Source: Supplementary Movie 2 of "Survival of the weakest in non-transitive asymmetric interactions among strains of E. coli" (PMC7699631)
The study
The authors engineered three E. coli MG1655 strains that each release a different toxin and carry immunity to their own toxin and to one other, so that attack runs in a loop. Strain R (colicin E3) attacks G, G (colicin E7) attacks B, and B (colicin V) attacks R. They follow the competition on solid agar, where interactions stay local.

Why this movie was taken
It is one of a series of plates seeded at different densities. The three strains, from cultures diluted 1:10,000, were mixed randomly at 1:1:1 on one round agar dish (standard 100 mm format) and kept at 37 °C. Every 24 h the lawn was replica-plated onto fresh agar and imaged, so each frame is one day; printed labels run from day 4 to day 29. Red is mKate2 fluorescence (Strain R) and green is sfGFP (Strain G). Blue is a false colour computed for areas lacking both signals, assigned to Strain B; it is not a fluorophore. Single panel, no scale bar.

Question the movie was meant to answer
How does the area held by each strain change over repeated passages, and which strains persist?

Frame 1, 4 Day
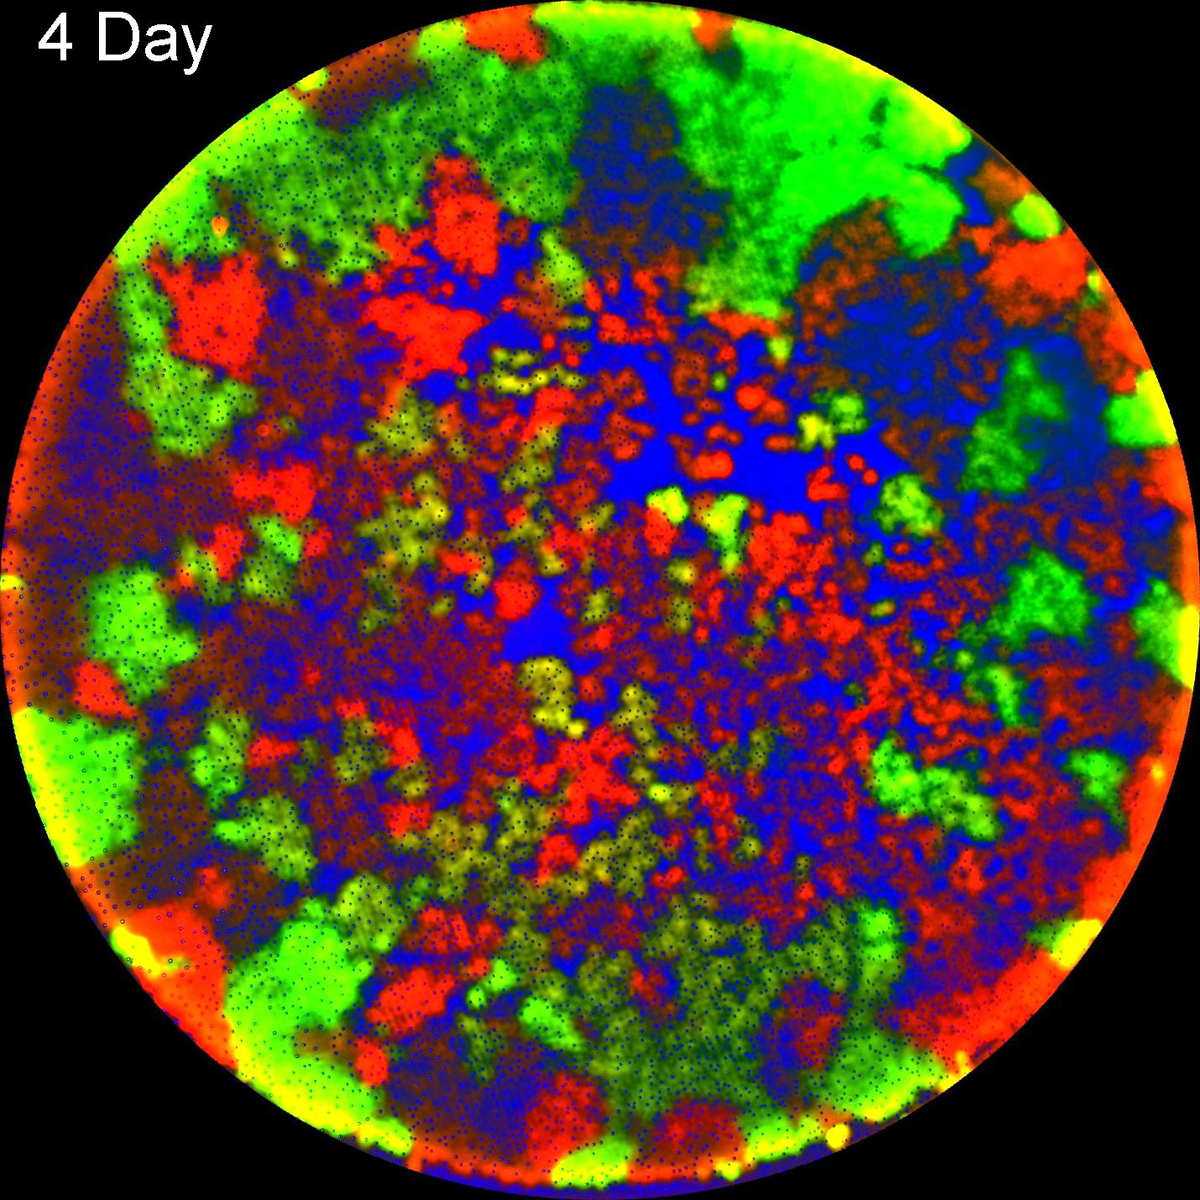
Three engineered E. coli strains share this lawn in a rock-paper-scissors loop. Strain R makes colicin E3, which cleaves ribosomal RNA in G; G makes colicin E7, a DNase that kills B; B makes colicin V, which enters R through the Cir receptor and collapses its inner-membrane potential (PMC12511343). Each strain resists its own toxin and that of its prey, so only its attacker can kill it. From other work, E colicins escape when a few producers lyse (about 3% for the related colicin E2, PMC4032534), whereas colicin V is exported by living cells. On agar, the toxins should act mainly at borders, where the winner can grow into cleared ground. Daily replica plating carries the map onto fresh nutrients, so the movie tests whether local chasing sustains all three strains.

At day 4 each strain holds very roughly a third of the dish, but in different places. G (sfGFP) holds large, coherent domains toward the dish margin and smaller islands inside. R (mKate2) forms compact patches and, across the centre, a fine-grained mosaic with B, so attacker and victim share a very long front there. Dim mKate2 areas could be thinned R or unresolved R–B mixtures. B is inferred from missing fluorescence, so sparse growth or pinprick transfer gaps may inflate its area. Dual signal in central islands and at the rim may reflect mixing or optical overlap. One frame cannot show which borders are moving.

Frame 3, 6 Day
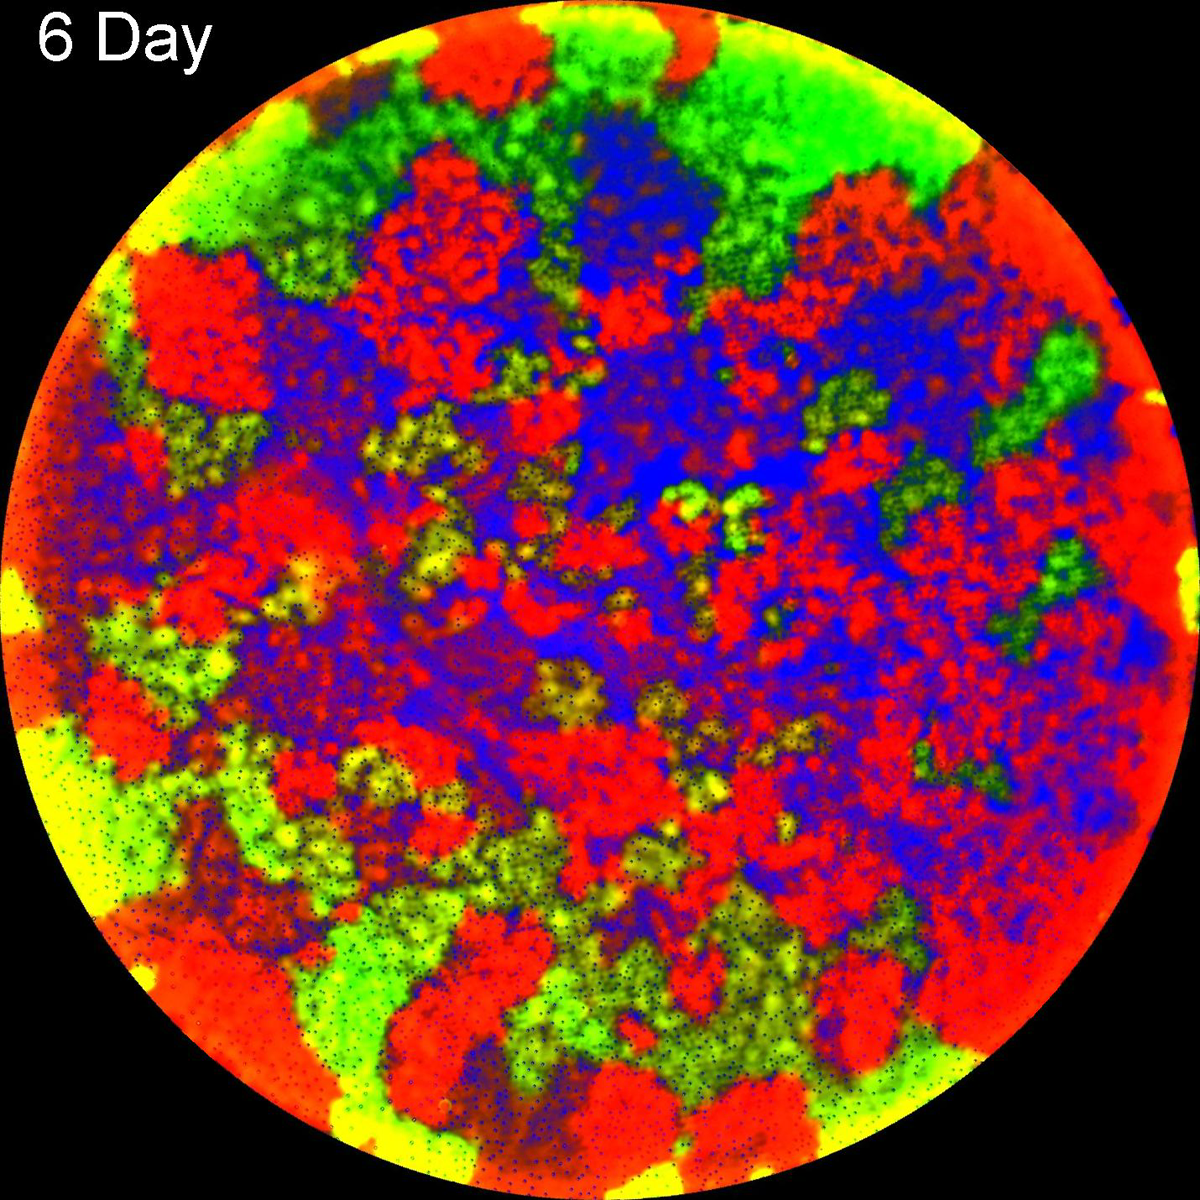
Strain R is winning ground from G, the step the loop predicts where colicin E3 meets its target. R patches beside G enlarge and fill in along the lower margin and inside the upper-left G domain, while R joins into a nearly continuous band along the right rim. G's islands on that side shrink to thin remnants, and several rim pockets disappear. Colicin E3 probably stops protein synthesis in bordering G cells, letting R occupy the space after each transfer.

G is not retreating everywhere: near the lower-left rim it bridges a former R–B gap, consistent with colicin E7 clearing B there. B persists through the centre, but R clusters within the mosaic have grown, so colicin V is not visibly reversing R's gain. Either B's attack is weaker, or R outgrows its losses.

The edge of the dim upper-right mixture, where it touches G, became dense R, so it did contain viable R; the ground behind it still reads mostly as B. Elsewhere, dim mKate2 and B areas swing between days, making B's net change uncertain.

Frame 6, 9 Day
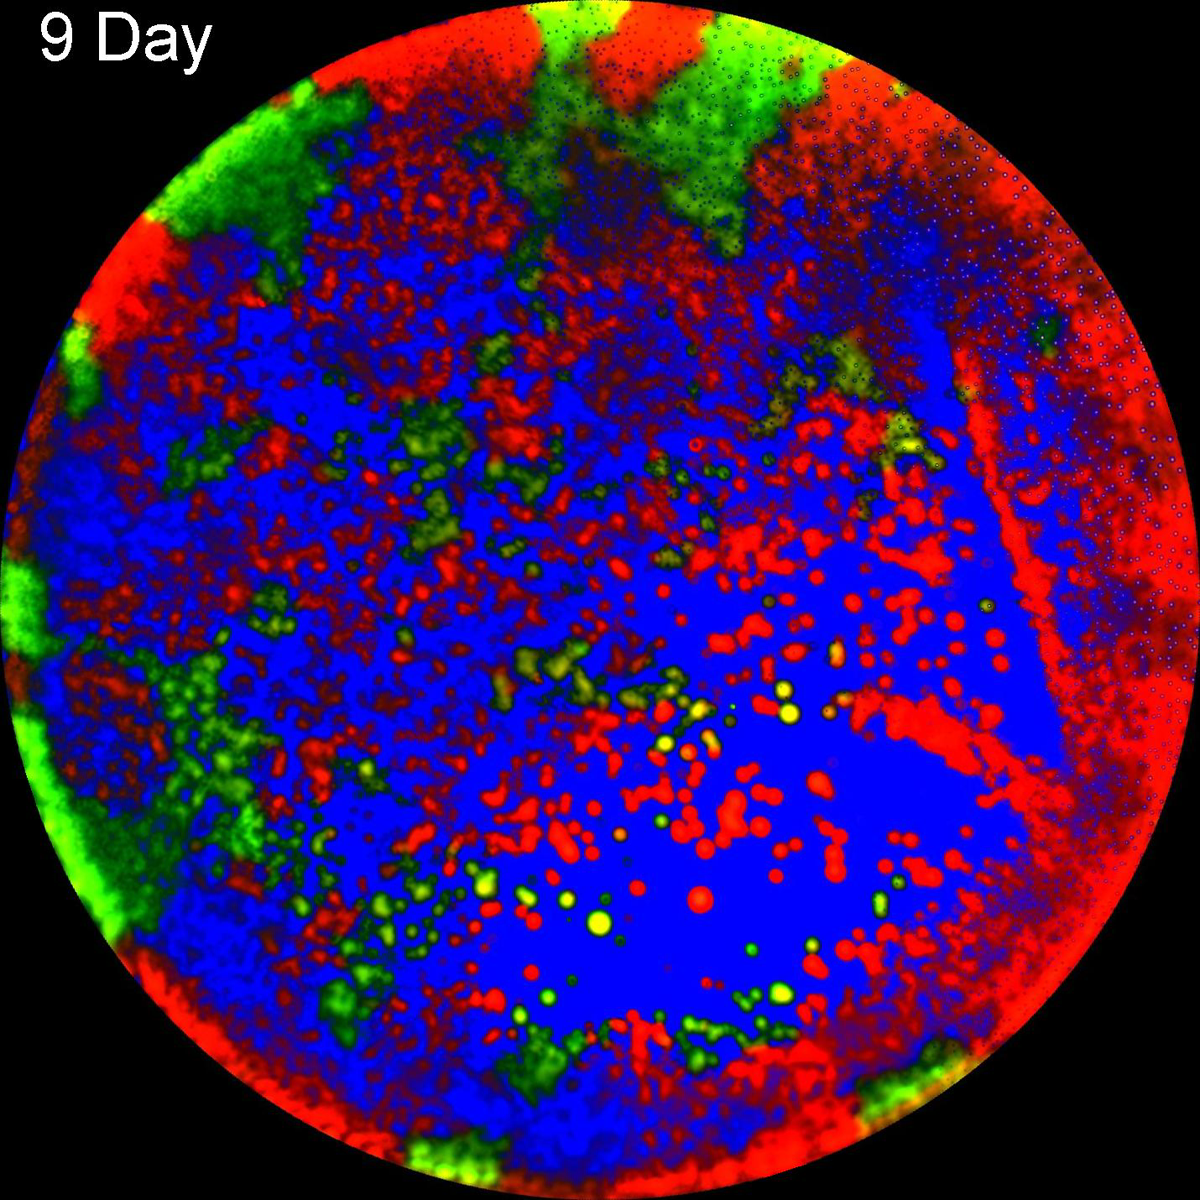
The R–G front keeps moving as colicin E3 predicts, while the interior map is thinning into small clonal clusters. Along the upper rim, R progressively takes ground from G: by day 8 an R–B mosaic inside the arc has reached the R patch at the margin, so G's large arc is split into separate domains. Inside the lawn, R's compact patches broke into a granular mosaic by day 8, when R fell overnight from about half of the dish to under a third, so its day-6 gain there did not hold. Colicin V from B could be eroding R, but sparse transfer would also leave scattered founders.

The bare look of the lower right at day 9 is probably a transfer bottleneck. R and G now grow there as separate round colonies beside linear smears of R, in an almost uniform area without fluorescence. Over days 8 and 9 both strains are depleted in this part of the lawn, R by about half and G by about four-fifths, and no single toxin front would remove both in such a pattern. Much of that area assigned to B may therefore be bare agar. Interior G is hit hard, but its rim domains survive as a refuge.

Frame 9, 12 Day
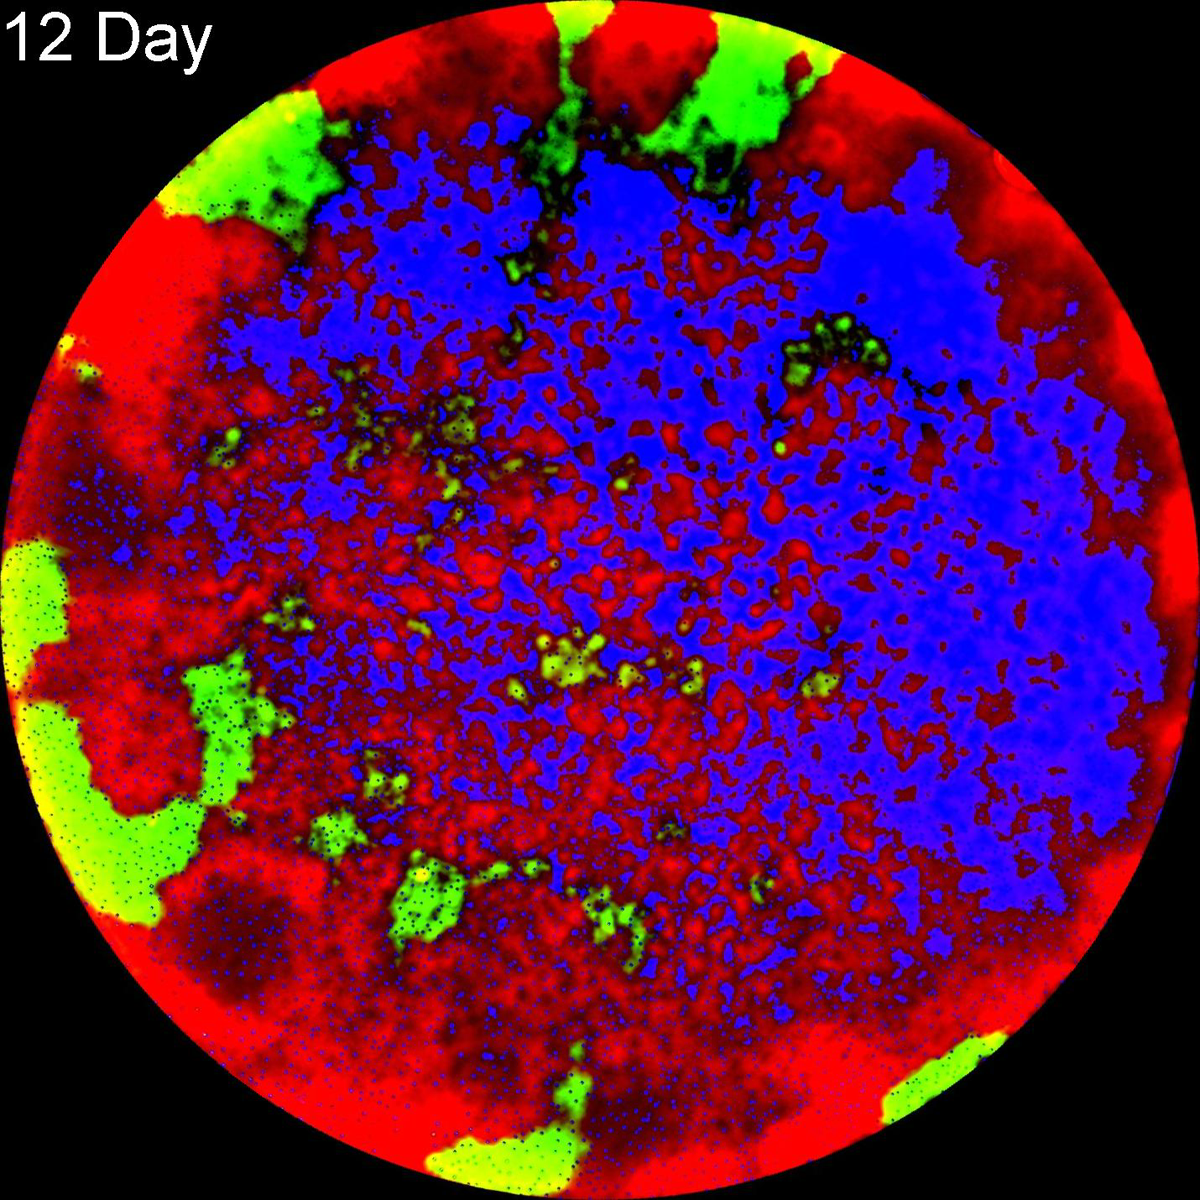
The thinned lower-right lawn refills, which supports a transfer gap rather than a killing front: the isolated R and G colonies first swell into lobed patches and merge, as cells do on open agar, and then an R–B mosaic closes the area. Once B is probably dense there, the loop's third step looks plausible. On the right, R's linear smear and much of the dense R beside it give way to a coherent B domain inside a persistent R rim. Colicin V would do this, so the earlier suggestion that B attacks weakly may not hold where B is dense, although uneven replica transfer could contribute.

G consolidates into sharp-edged rim domains and a hooked lower-left domain. Its interior islands gain with the refill at day 10 but shrink again by day 12 to less than they held at day 9, so open ground gave G only a brief respite before R and B closed in. R narrows its upper stem and nearly erases one left-rim pocket, consistent with colicin E3. R's apparent spread over B on the left has no toxin to explain it, and dim mKate2 there remains ambiguous.

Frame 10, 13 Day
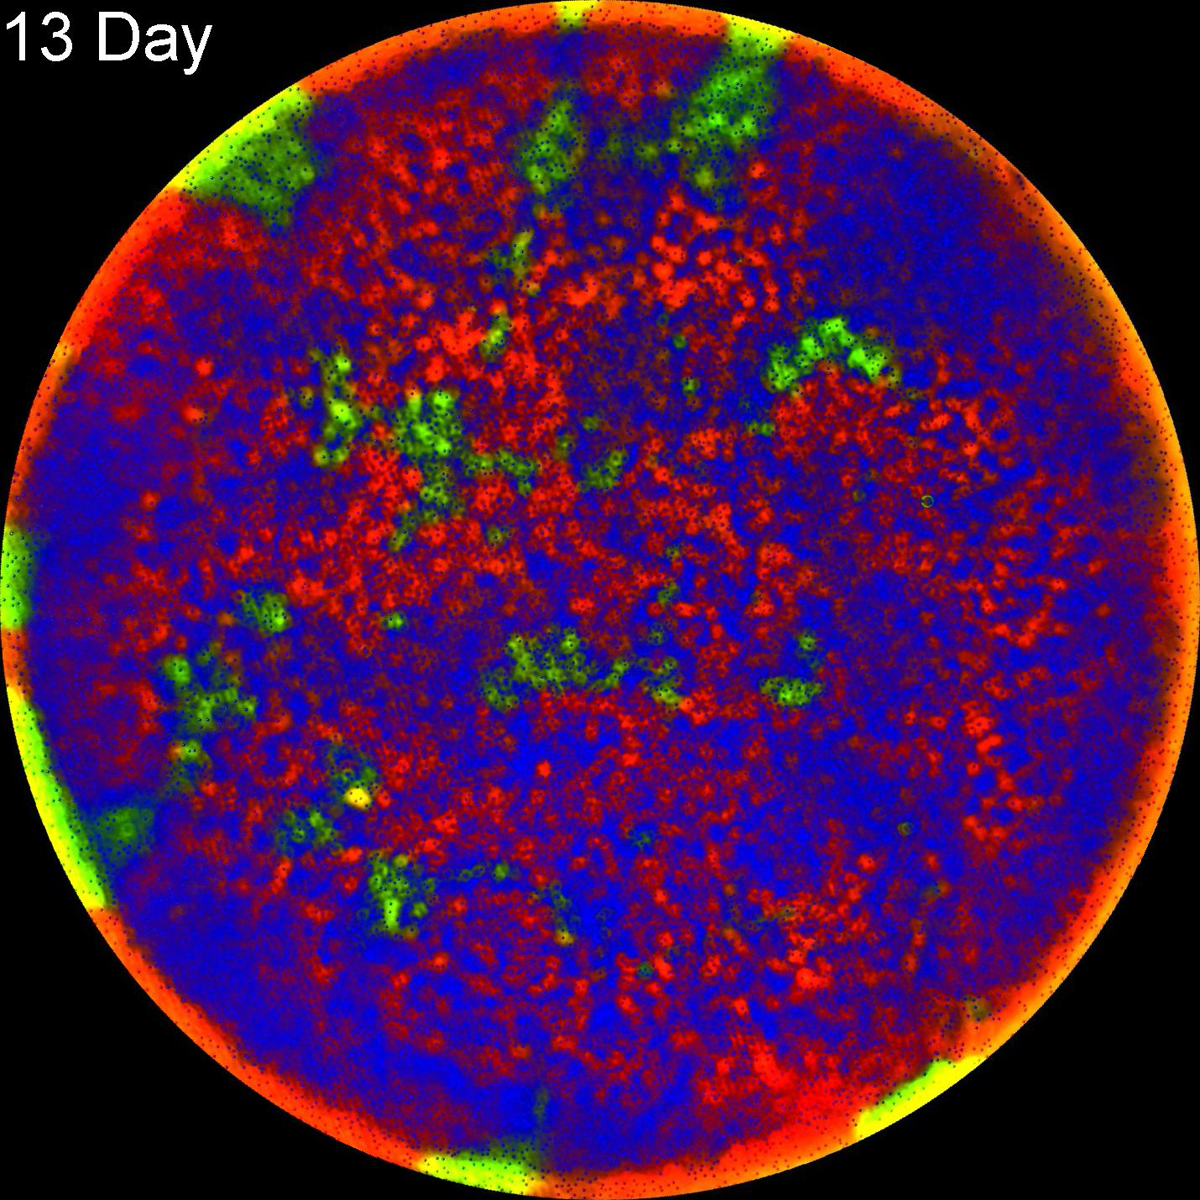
G's territories keep their places while the R–B map around them is redrawn, so most of this overnight change is probably not toxin warfare. Dense R just inside the rim gives way to dim or B-assigned lawn around much of the dish, while R clusters reappear across the right-hand B domain. Colicin V could explain R's loss but not R's return, and no front would cross the dish in a day; uneven transfer or altered signal scaling fits better. The return also weakens my day-12 reading of that domain as a colicin V conquest: R probably survived there as a dim minority.

G's changes are more local. Its right-hand arc fills in and its upper-left interior islands brighten, so they held viable founders. The lower-left hook breaks into fragments and a rim strip, and the rim domains dim inward; colicin E3 could contribute, but R does not clearly occupy the vacated ground. All three strains appear to persist, with B still inferred.

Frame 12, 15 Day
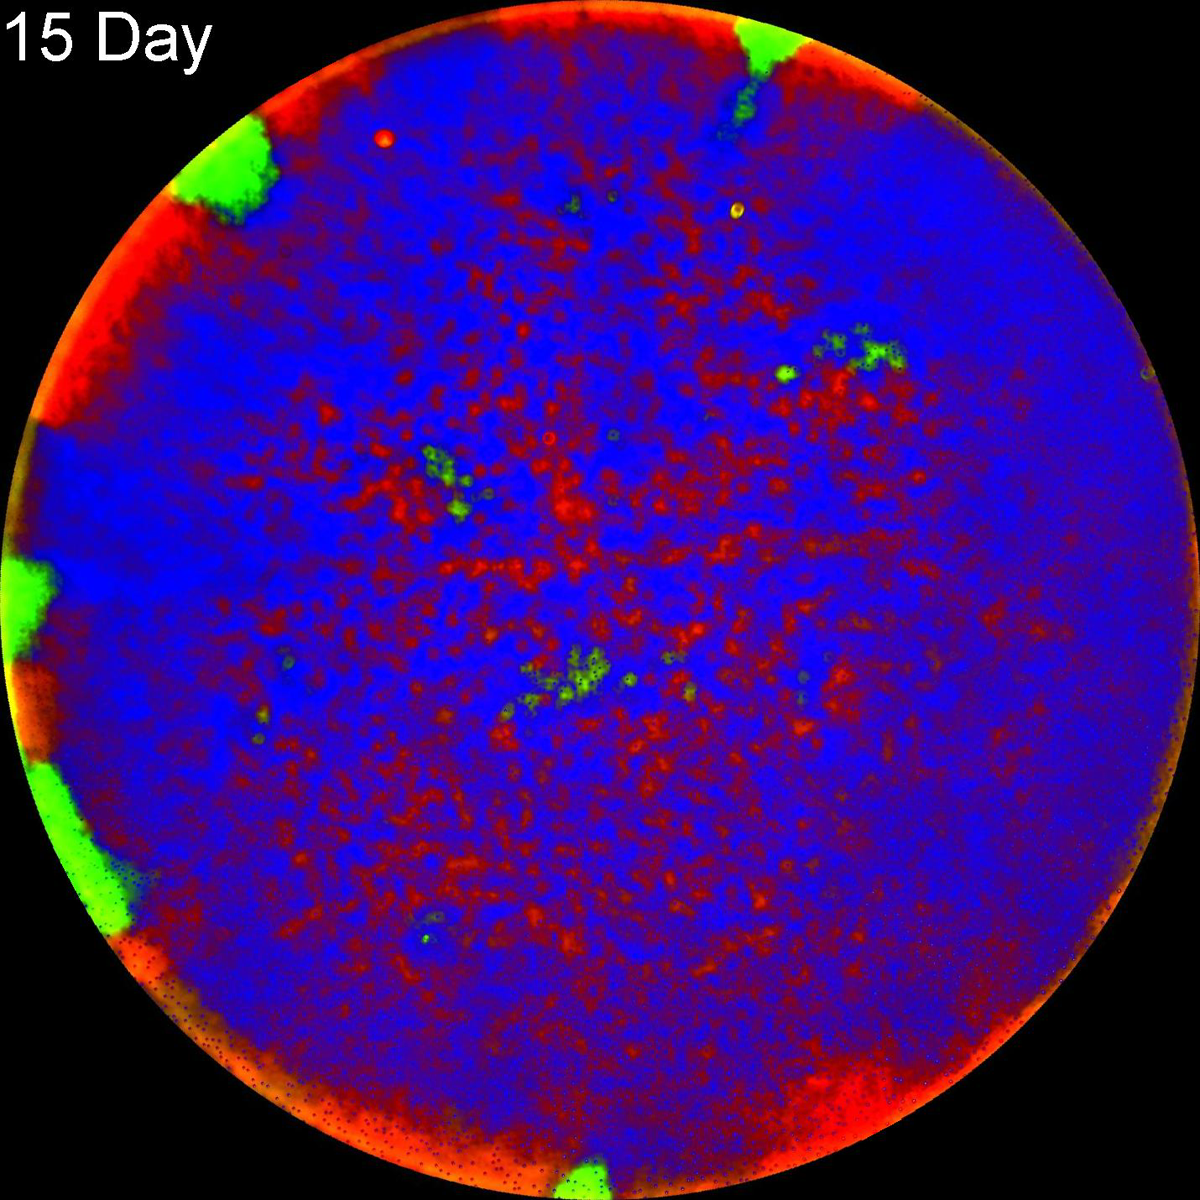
Strain G is losing its small interior colonies while holding its larger rim domains. Over two transfers its upper islands fade, the left and lower-left ones shrink to specks, and the right-hand arc breaks up, so the upper-left brightening at day 13 was not a recovery. Small clones expose most of their cells to R's colicin E3 and leave few founders. At the upper rim, R flanks G's inner extension as it narrows to a thread, and R takes over the lower-right rim pocket. The upper-left and lower-left rim domains are dense again, so their day-13 dimming was not lasting loss.

R's clusters, dense at day 14, thin and dim overnight as B-assigned lawn expands. Colicin V is plausible: in a fine mosaic every R cluster borders B, so losses can be dish-wide without a travelling front, correcting my earlier objection. Large R blocks survive at parts of the rim. Uneven transfer or signal scaling could still exaggerate B's gain.

